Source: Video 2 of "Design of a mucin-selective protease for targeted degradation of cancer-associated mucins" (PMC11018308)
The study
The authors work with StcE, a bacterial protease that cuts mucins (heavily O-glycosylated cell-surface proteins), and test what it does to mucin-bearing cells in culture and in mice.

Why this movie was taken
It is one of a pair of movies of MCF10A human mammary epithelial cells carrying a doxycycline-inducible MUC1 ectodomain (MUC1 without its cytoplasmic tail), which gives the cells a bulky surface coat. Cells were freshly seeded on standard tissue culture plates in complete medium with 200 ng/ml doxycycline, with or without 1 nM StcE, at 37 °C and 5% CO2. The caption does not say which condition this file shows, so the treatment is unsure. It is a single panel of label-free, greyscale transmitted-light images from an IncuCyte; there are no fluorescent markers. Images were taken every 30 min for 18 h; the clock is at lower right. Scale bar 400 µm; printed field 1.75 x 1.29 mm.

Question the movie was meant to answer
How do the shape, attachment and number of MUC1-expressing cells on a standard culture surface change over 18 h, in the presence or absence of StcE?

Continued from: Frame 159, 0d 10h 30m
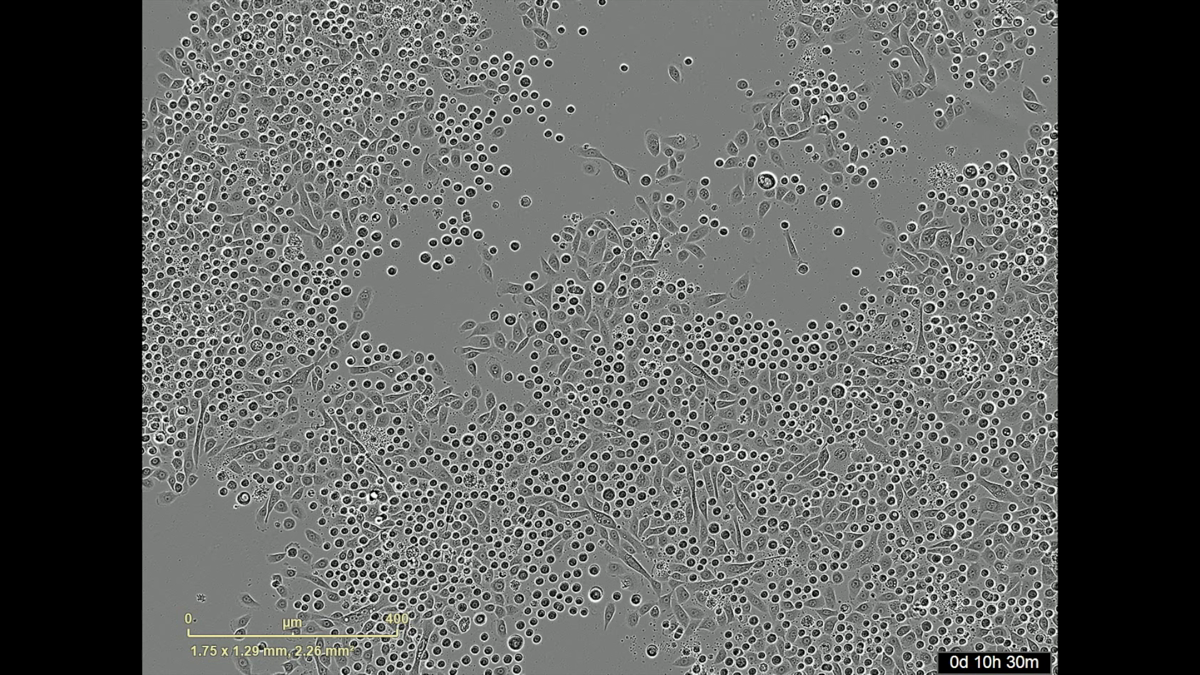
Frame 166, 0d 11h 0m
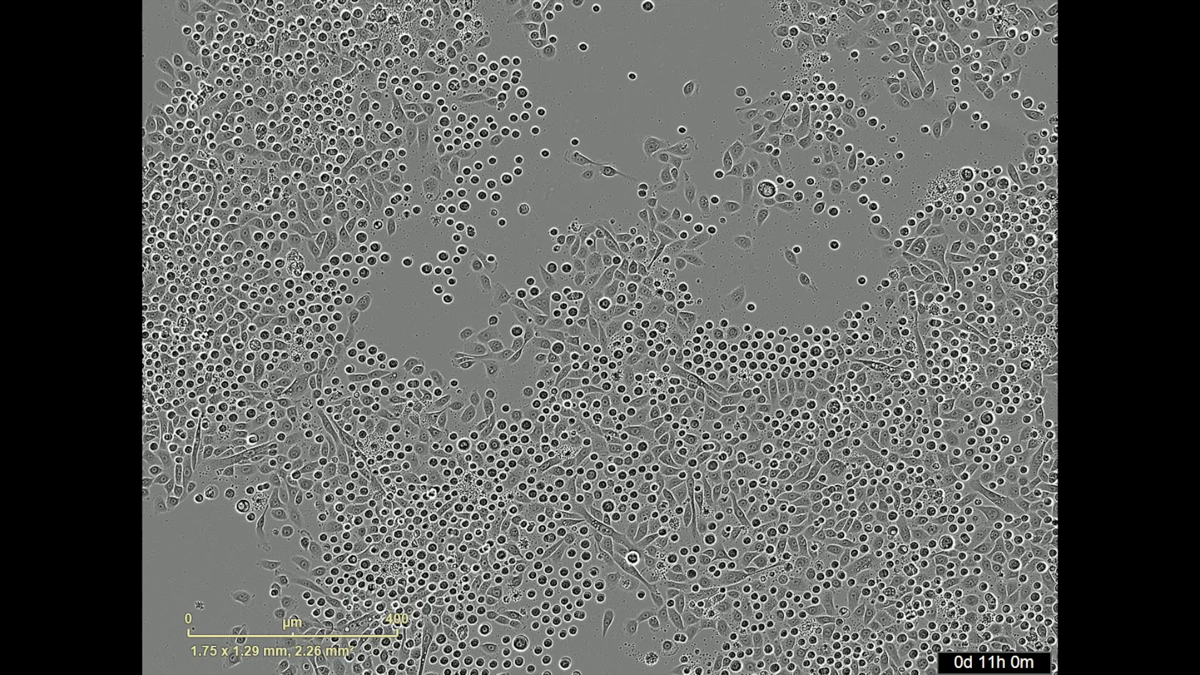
Two populations still behave differently: anchored cells keep their footing, while many round cells remain loose after 11 h. Measured against fixed flat cells, because the field has again shifted slightly, round cells beside the left crowd have spread into strings reaching toward the left bare area. The array below the right bare area has closed into an almost regular, still-round packing, so its cells are pushed together without flattening or visibly joining.

In the right bare area, the wedge and the rimmed cell at its lower end have become two small flat cells about 50 µm apart, and the smooth round cell has shifted to lie beside the upper one. The two presumed daughters have therefore probably come together and re-spread separately, which fits division better than chance drifting.

A bright round cell now sits over the long spindle below the central crowd. The spindle persists beneath it, so a poorly attached cell has probably drifted there, although mitotic rounding of a neighbour is possible. Such lasting non-adhesion suits intact coats on many cells; in the study's other recording almost no round cells are left by this time.

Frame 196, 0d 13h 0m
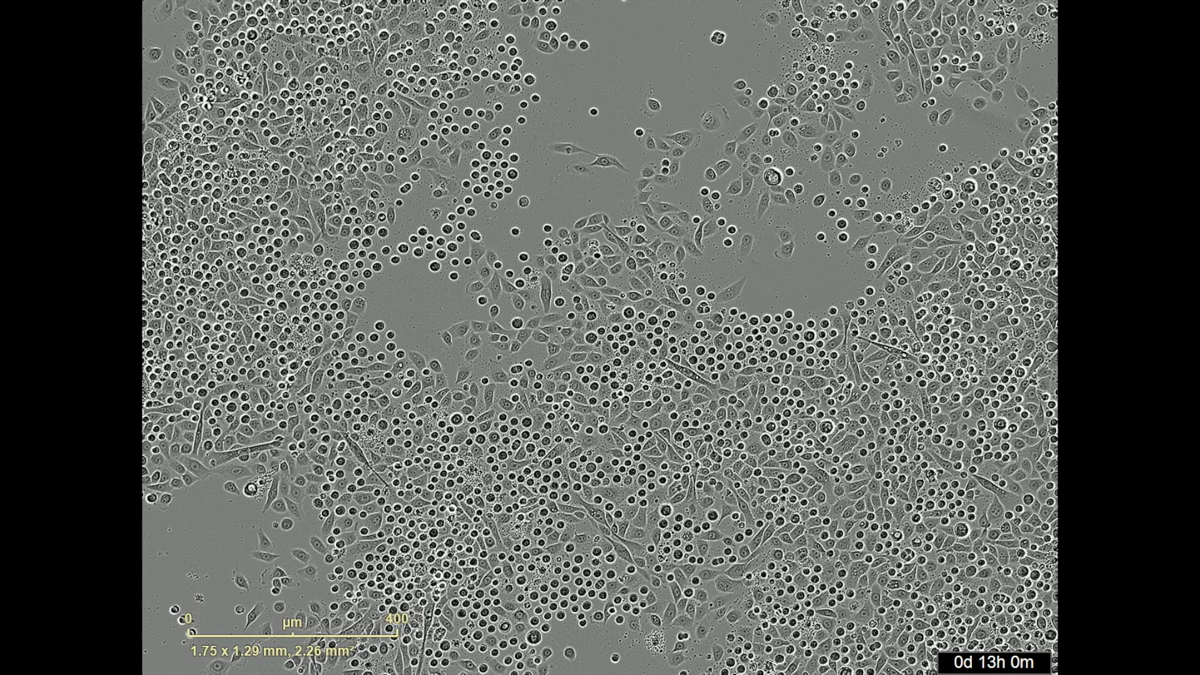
The anchored cells are consolidating, exploring open plastic and packing together where they meet, while the round cells no longer convert in visible numbers. The count of round cells had fallen to roughly half its starting value by 10 h 30 min and has stayed there since, so the cells able to spread have mostly done so. Flat and stretched cells at the edge of the lower-left crowd have become more numerous over the bare plastic and change position and shape from one half-hour to the next, suggesting active crawling outward. At the top of the central raft, the mix of round and pointed cells has become a closer patch of flat ovals. This is probably early epithelial packing, though E-cadherin junctions remain unproven.

Round cells gather into a new, regularly packed cluster beside the left crowd, and the array below the right bare area is rearranged but still round. The bright cell over the long spindle slips about 30 µm by 11 h 30 min, has moved nearly 40 µm further off the spindle by 12 h 30 min, and is no longer there at 13 h, with no visible daughters. Such wandering favours a weakly held cell over mitosis. Persistent non-adhesion at 13 h fits coats left intact on many cells.

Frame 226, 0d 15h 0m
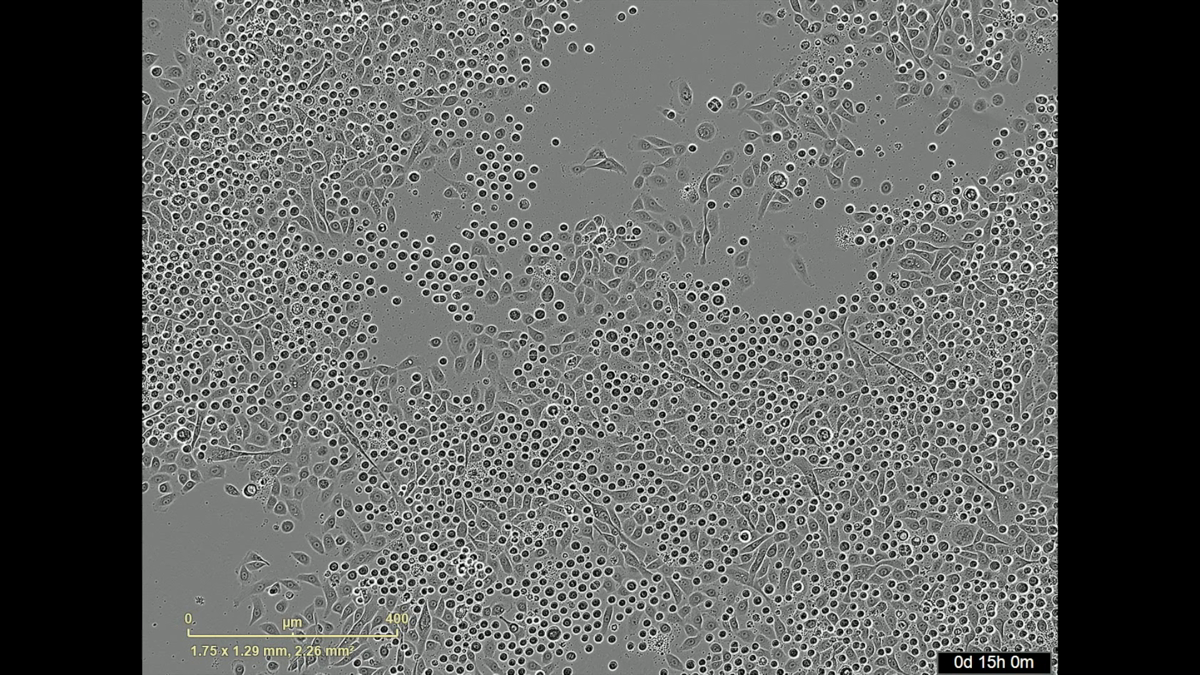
The anchored cells are still crawling and making contacts, while many round cells remain unable to grip the plastic after 15 h. Two spindle-shaped cells in the upper gap have shortened and drawn into a compact, touching group. In the right bare area, one of the two small flat cells stretches into a spindle and shifts downward while its pale neighbour stays nearby, which suits actin-driven crawling. Flat cells also form a broader, closer band along the lower-left crowd's edge, partly because the round cells there have drawn back by tens of micrometres and uncovered them.

Round cells drift into the left bare area as a packed raft, and the array below the right bare area stays round. A compact clump of four similar lobes, about 30 µm across, keeps its shape while moving back and forth over open plastic, so its cells probably hold each other better than the surface. They may have stuck together, or be sisters from division without attachment. Thus whatever blocks substrate anchorage need not prevent all cell–cell attachment. Intact MUC1 coats could explain the loose cells.

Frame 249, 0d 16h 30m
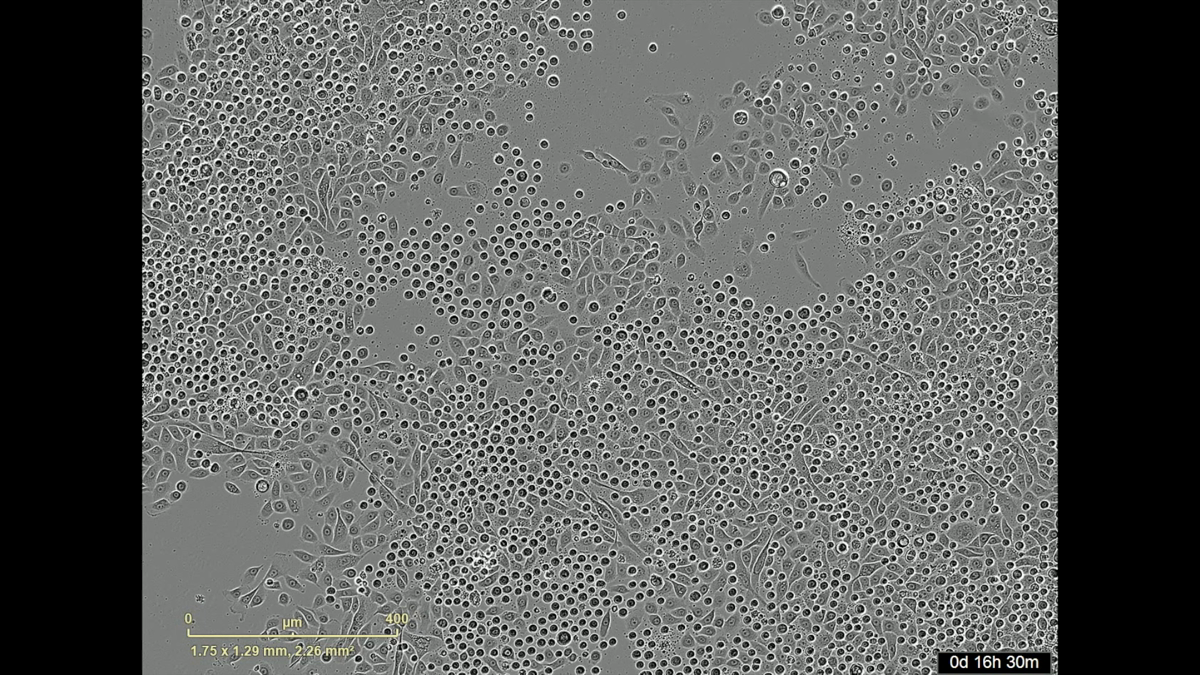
The anchored cells keep crawling and stretching, while the round cells are only being regrouped. In the right bare area, the small spindle lengthens and trails a thin tail by 16 h, as expected if actin pulls the front forward before rear adhesions release. A flat cell in the upper gap opens into a fan-shaped edge by 16 h 30 min, probably a lamellipodium. The compact group nearby stretches into a slender pair, so its earlier contraction was reversible.

Round cells close the channel between the left and central crowds with a larger packed raft, still without spreading. At the lower-left crowd they draw back a further 35 µm or so, and more flat cells lie exposed in their wake, probably spread earlier beneath them. In the lower-central crowd, round cells pack and shift among and apparently over flat cells, while long spindles there stay put. Some may now be unable to reach plastic, but those over bare plastic also remain round, so lack of space cannot be the whole explanation. The four-lobed clump stays together as it drifts. An intact MUC1 coat on many cells remains the likelier reading, but the treatment is unproven.

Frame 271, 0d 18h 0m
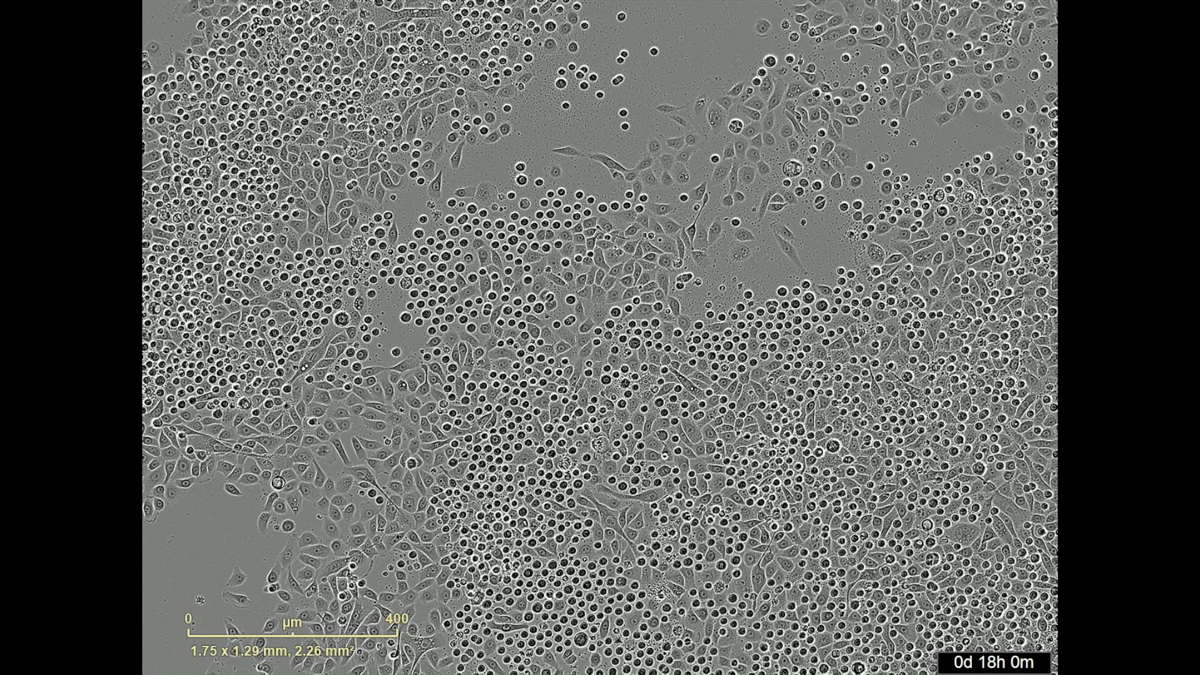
The system ends as two populations: an anchored, motile layer, and many round cells that still slide over plastic and apparently over their attached neighbours. As round cells shift another 70 µm or so away from the left edge of the lower-left crowd, a nearly continuous carpet of flat cells appears in their wake. So many cells could not have spread within 90 min, so they were probably lying beneath. This means the crowds hid part of the attachment.

The anchored cells keep remodelling. The slender pair in the upper gap lengthens, while the nearby fan-shaped cell narrows, having probably withdrawn its lamellipodium. Beside the long spindles in the lower-central crowd, a cell becomes a broad crosswise band by 17 h 30 min.

After 18 h, anchorage is substantial but incomplete, with round cells still at roughly half their starting number. The study's other recording ends as an almost continuous flat sheet with hardly any round cells. If that dish had StcE, the lasting loose fraction here reflects intact MUC1 coats on many cells, and the spreaders may carry less MUC1. Morphology alone cannot prove the treatment, but this movie is more probably the one without StcE.

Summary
MCF10A cells settle, grip adsorbed matrix through integrins, then spread and crawl using actin. A bulky MUC1 ectodomain is expected to hold the membrane off the surface, and StcE should trim it.

At 0 h nearly all the cells are separate spheres, and through 1 h 30 min whole patches are carried about, probably by fluid or plate motion. A few flatten by 2 h 30 min to 3 h 30 min and stay put while round neighbours drift. Spreading multiplies from 4 h 30 min, and crawling follows by 6 h, when a teardrop-shaped cell trails a long tail. Flat cells abut in patches by 7 h 30 min. One cell rounds up by 8 h and is replaced at 9 h by two joined by a narrow waist, probably a division. Round cells fall to roughly half their starting number by 10 h 30 min and then level off. From then to 18 h the attached cells stretch and pack together, while the round cells only regroup into rafts. By 18 h drifting rafts have uncovered a nearly continuous flat layer, so attachment had been partly hidden beneath them.

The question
The movie answers this partly. Cells change from almost uniformly round and loose (0 h) to a mixture: first anchored spreaders (4 h 30 min), many flat and spindle-shaped cells (8 h 30 min), and flat patches beside persistent round rafts (13 h and 18 h). Attachment rises substantially, then conversion of round cells stalls. Total number is not answered: rafts enter, leave and overlie attached cells, so a change in the field is not growth or loss. StcE's effect is answered only by inference. In the study's Video 3, with the same clock and scale, about half of the round cells have spread by 1 h 30 min, over 90% by 4 h 30 min, and nearly all by 18 h, including crowded ones. If Video 3 is the StcE-treated partner, StcE restores fast attachment and this movie is the untreated dish. Labels were not visible, and Video 1 repeats this same recording, so the captions or surface MUC1 staining are needed to settle it.

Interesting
1. Round cells slide over plastic and apparently over attached cells, which keep their footing, and the round fraction stops falling after about 10 h 30 min. A plateau suggests two kinds of cell rather than one slow process, perhaps high and low MUC1 carriers, although cells blocked by attached neighbours and exchange across the field edge could also contribute. I am confident of the split but unsure of its cause. Live surface MUC1 labelling, or sorting high and low expressers before seeding, would test it.

2. Many unanchored cells still look intact and round at 18 h, though granular debris also accumulates. The coat might delay anoikis, the death caused by lost attachment; in breast epithelial cells in suspension, MUC1 reduced anoikis, an effect assigned mainly to its extracellular domain (PMC4649521). My confidence is low, because individual round cells were not tracked and death may come later. Caspase and viability dyes, with and without doxycycline or StcE, would test it.

3. A compact clump of four similar lobes drifts intact from about 13 h to 18 h, so cell–cell attachment may persist without substrate grip. The cohesion is clear, but its basis is not: it could be E-cadherin, sisters that divided without attaching, or sticky debris. E-cadherin staining, calcium chelation and faster imaging would distinguish these.

